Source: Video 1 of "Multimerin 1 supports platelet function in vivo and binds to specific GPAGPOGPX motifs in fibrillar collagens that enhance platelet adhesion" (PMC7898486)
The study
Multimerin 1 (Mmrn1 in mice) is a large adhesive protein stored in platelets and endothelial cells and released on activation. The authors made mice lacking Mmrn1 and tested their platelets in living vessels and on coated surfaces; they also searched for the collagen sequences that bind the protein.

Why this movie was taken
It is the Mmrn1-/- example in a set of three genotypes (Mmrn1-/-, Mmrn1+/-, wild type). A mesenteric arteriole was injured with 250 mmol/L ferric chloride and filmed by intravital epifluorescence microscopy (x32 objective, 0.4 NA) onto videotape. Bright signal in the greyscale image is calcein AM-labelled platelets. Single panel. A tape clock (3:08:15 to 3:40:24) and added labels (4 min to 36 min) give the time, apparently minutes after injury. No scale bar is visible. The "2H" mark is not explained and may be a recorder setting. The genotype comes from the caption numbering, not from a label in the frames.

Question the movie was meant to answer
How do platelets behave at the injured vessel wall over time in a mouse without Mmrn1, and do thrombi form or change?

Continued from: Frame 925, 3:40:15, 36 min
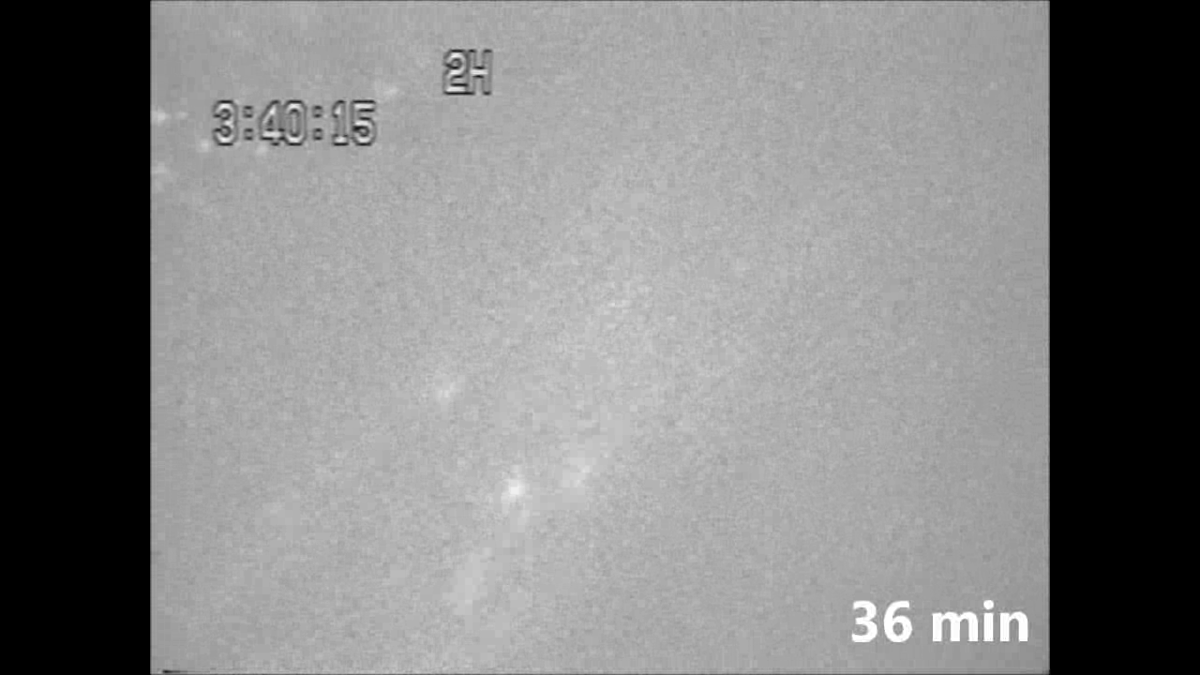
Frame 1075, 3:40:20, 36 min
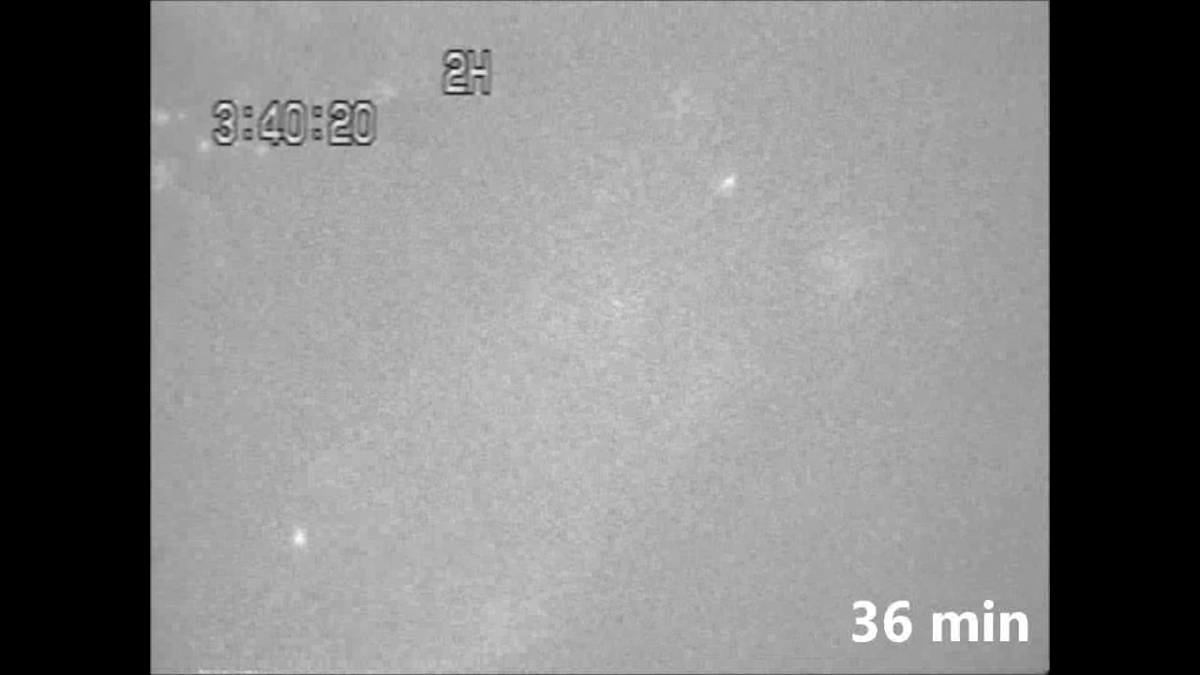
One platelet, or a very small clump, now holds to the injured arteriole far longer than its neighbours, the clearest sign of firm adhesion so far. This compact body is absent at 3:40:15 and appears abruptly beside one wall at 3:40:16. It creeps a short way along the vessel for about a second, in the direction that slipping bodies took at 20 min, then stops and keeps its place through 3:40:20, even as a streak passes close by at 3:40:19. Slow travel followed by arrest is the order expected if GPIb on von Willebrand factor tethers a platelet first and integrins then secure it [PMC4284388], though neither receptor is reported here. So my earlier view of generally short-lived bonds needs this exception. If it is a platelet, and if the animal lacks multimerin 1 as captioned, such capture does not require the protein.

The body does not enlarge, so it has not visibly recruited other platelets. Elsewhere capture stays brief, lasting from a fraction of a second to about two seconds: two larger bodies, small aggregates or calcein-bearing leukocytes, appear at 3:40:18 and are gone by 3:40:19, and other points come and go at new sites. Long axial streaks return, so flow persists and the dim glow did not mean occlusion; no growing thrombus is visible.

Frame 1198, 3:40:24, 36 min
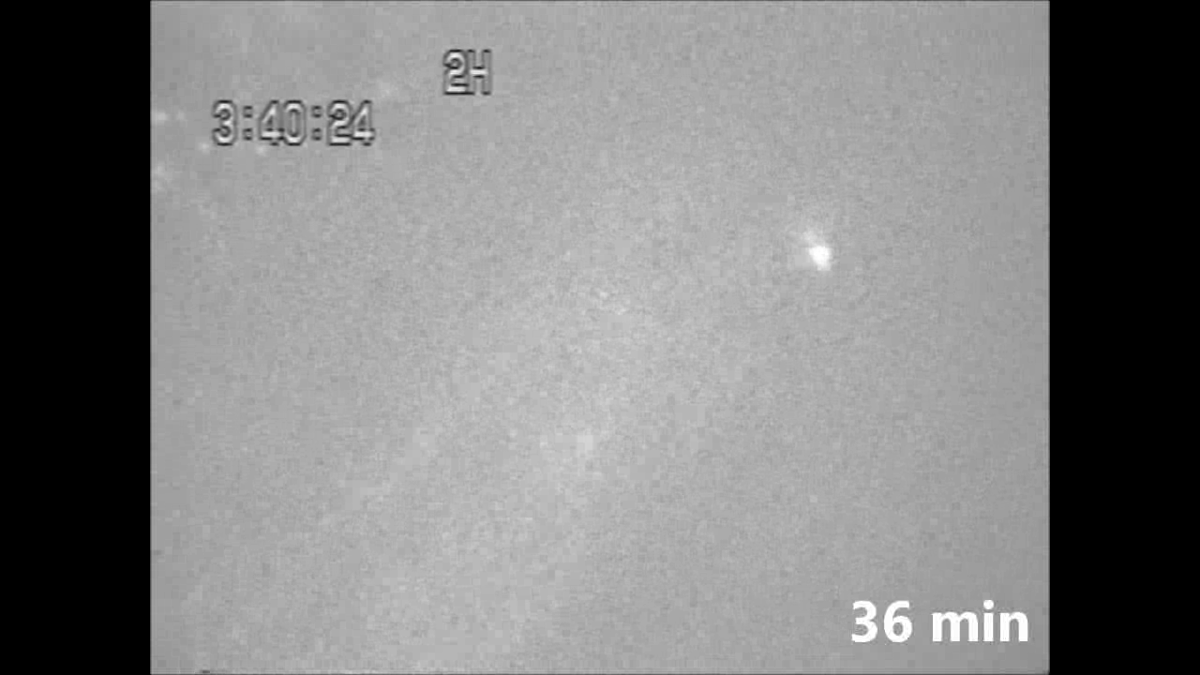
The injured wall has now lost its longest-held platelet or small clump, so even this attachment proved reversible. The compact body that arrived at 3:40:16 keeps its place until 3:40:22, slips slightly along the vessel axis at 3:40:23, then moves in small steps the same way over about a fifth of a second, dims and is gone by 3:40:24, a stay of nearly eight seconds. My earlier reading of firm, integrin-secured adhesion was therefore too strong, or the bonds did not last: they slipped and then failed under shear, and the body left without any others attached to it.

Larger bright bodies, small aggregates or calcein-bearing leukocytes, appear at 3:40:22, 3:40:23 and 3:40:24 at differing sites; the first two are quickly lost, and the last is still in place, creeping slightly, when the movie ends. Axial streaks still show flow.

In the sampled segments, platelets reach the wall but build no lasting, growing thrombus. The wild-type companion movie differs sharply, with the wall lined by bright platelet deposits at 8 min and a large mass in the lumen at 10 min. That contrast fits missing multimerin 1 bridging, but one vessel each cannot exclude a milder injury here.

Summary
Ferric chloride injures the arteriole wall. In other work, GPIb slows platelets on von Willebrand factor, collagen receptors and integrins secure them, and released ADP, thromboxane and thrombin recruit more. Released multimerin 1 would normally add bridges to collagen and von Willebrand factor [PMC5175582]; this mouse should lack it.

At 4 min, calcein-labelled platelets raced past as axial streaks and none was seen to stop. At 8 min the lumen was still open, and single bodies paused for about one to one and a half seconds (from 3:12:14 and from 3:12:20). By 20 min stopping was common: about forty bodies were held for a quarter of a second or more in ten seconds, most for under a second, and one held and then stepped along the vessel for almost three (3:24:20 to 3:24:23). At 36 min about twenty stopped; one arrived at 3:40:16, crept, arrested, then slipped and left at the end of 3:40:23, after nearly eight seconds. Streaks showed flow in every segment. Capture was repeated but reversible, probably because bonds rarely matured enough to resist shear. Focus and field also changed between segments, so the counts are only a guide. The gaps are unseen.

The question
Partly answered. In this arteriole, platelets contact the injured wall and some attach briefly, but no lasting, growing or occlusive thrombus is visible. Streaks without deposits at 3:08:15 to 3:08:20, the rapid loss of bodies at 3:24:15, the turnover through 3:24:20 and the failed eight-second hold show this best. In the wild-type companion movie, platelet deposits line the wall at 8 min, a large mass occupies the lumen at 10 min and clumps remain at 15 min. That contrast fits a role for multimerin 1, as does defective thrombus formation in ferric chloride-injured arterioles of mice lacking both Mmrn1 and α-synuclein [PMC5175582]. It is one vessel each, so milder injury or an out-of-focus wall remains possible. The file captioned Mmrn1+/- holds this same recording, with the same tape clock and passing cells. It therefore gives no independent heterozygous comparison, and it leaves uncertain which of the two genotypes is shown here. The movie samples only seconds at four times, so a thrombus could have formed and shed unseen, and no embolus was seen breaking off.

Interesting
1. Held bodies that slip nearly all go the same way along the vessel (24 of 26 at 20 min, all 12 at 36 min) while neighbours stay still. This is probably downstream translocation on GPIb bonds with poor integrin engagement; tissue movement would not do it. Confidence is moderate, because no receptor is labelled. High-speed confocal tracking with GPIb or integrin blockade in each genotype would test it.

2. The body held for nearly eight seconds at 36 min did not enlarge. Attachment may be uncoupled from recruitment by weak activation, though eight seconds may be too short to judge. Confidence is low. Platelet calcium imaging, a P-selectin label and longer continuous recording would show whether held platelets activate.

3. Large bright bodies arrive abruptly at 20 and 36 min, sometimes several together. They could be aggregates shed upstream or calcein-bearing leukocytes. I am fairly sure that they are carried in, but unsure of their identity. Separate platelet (GPIbβ) and leukocyte (CD45) labels, with imaging upstream, would distinguish them.

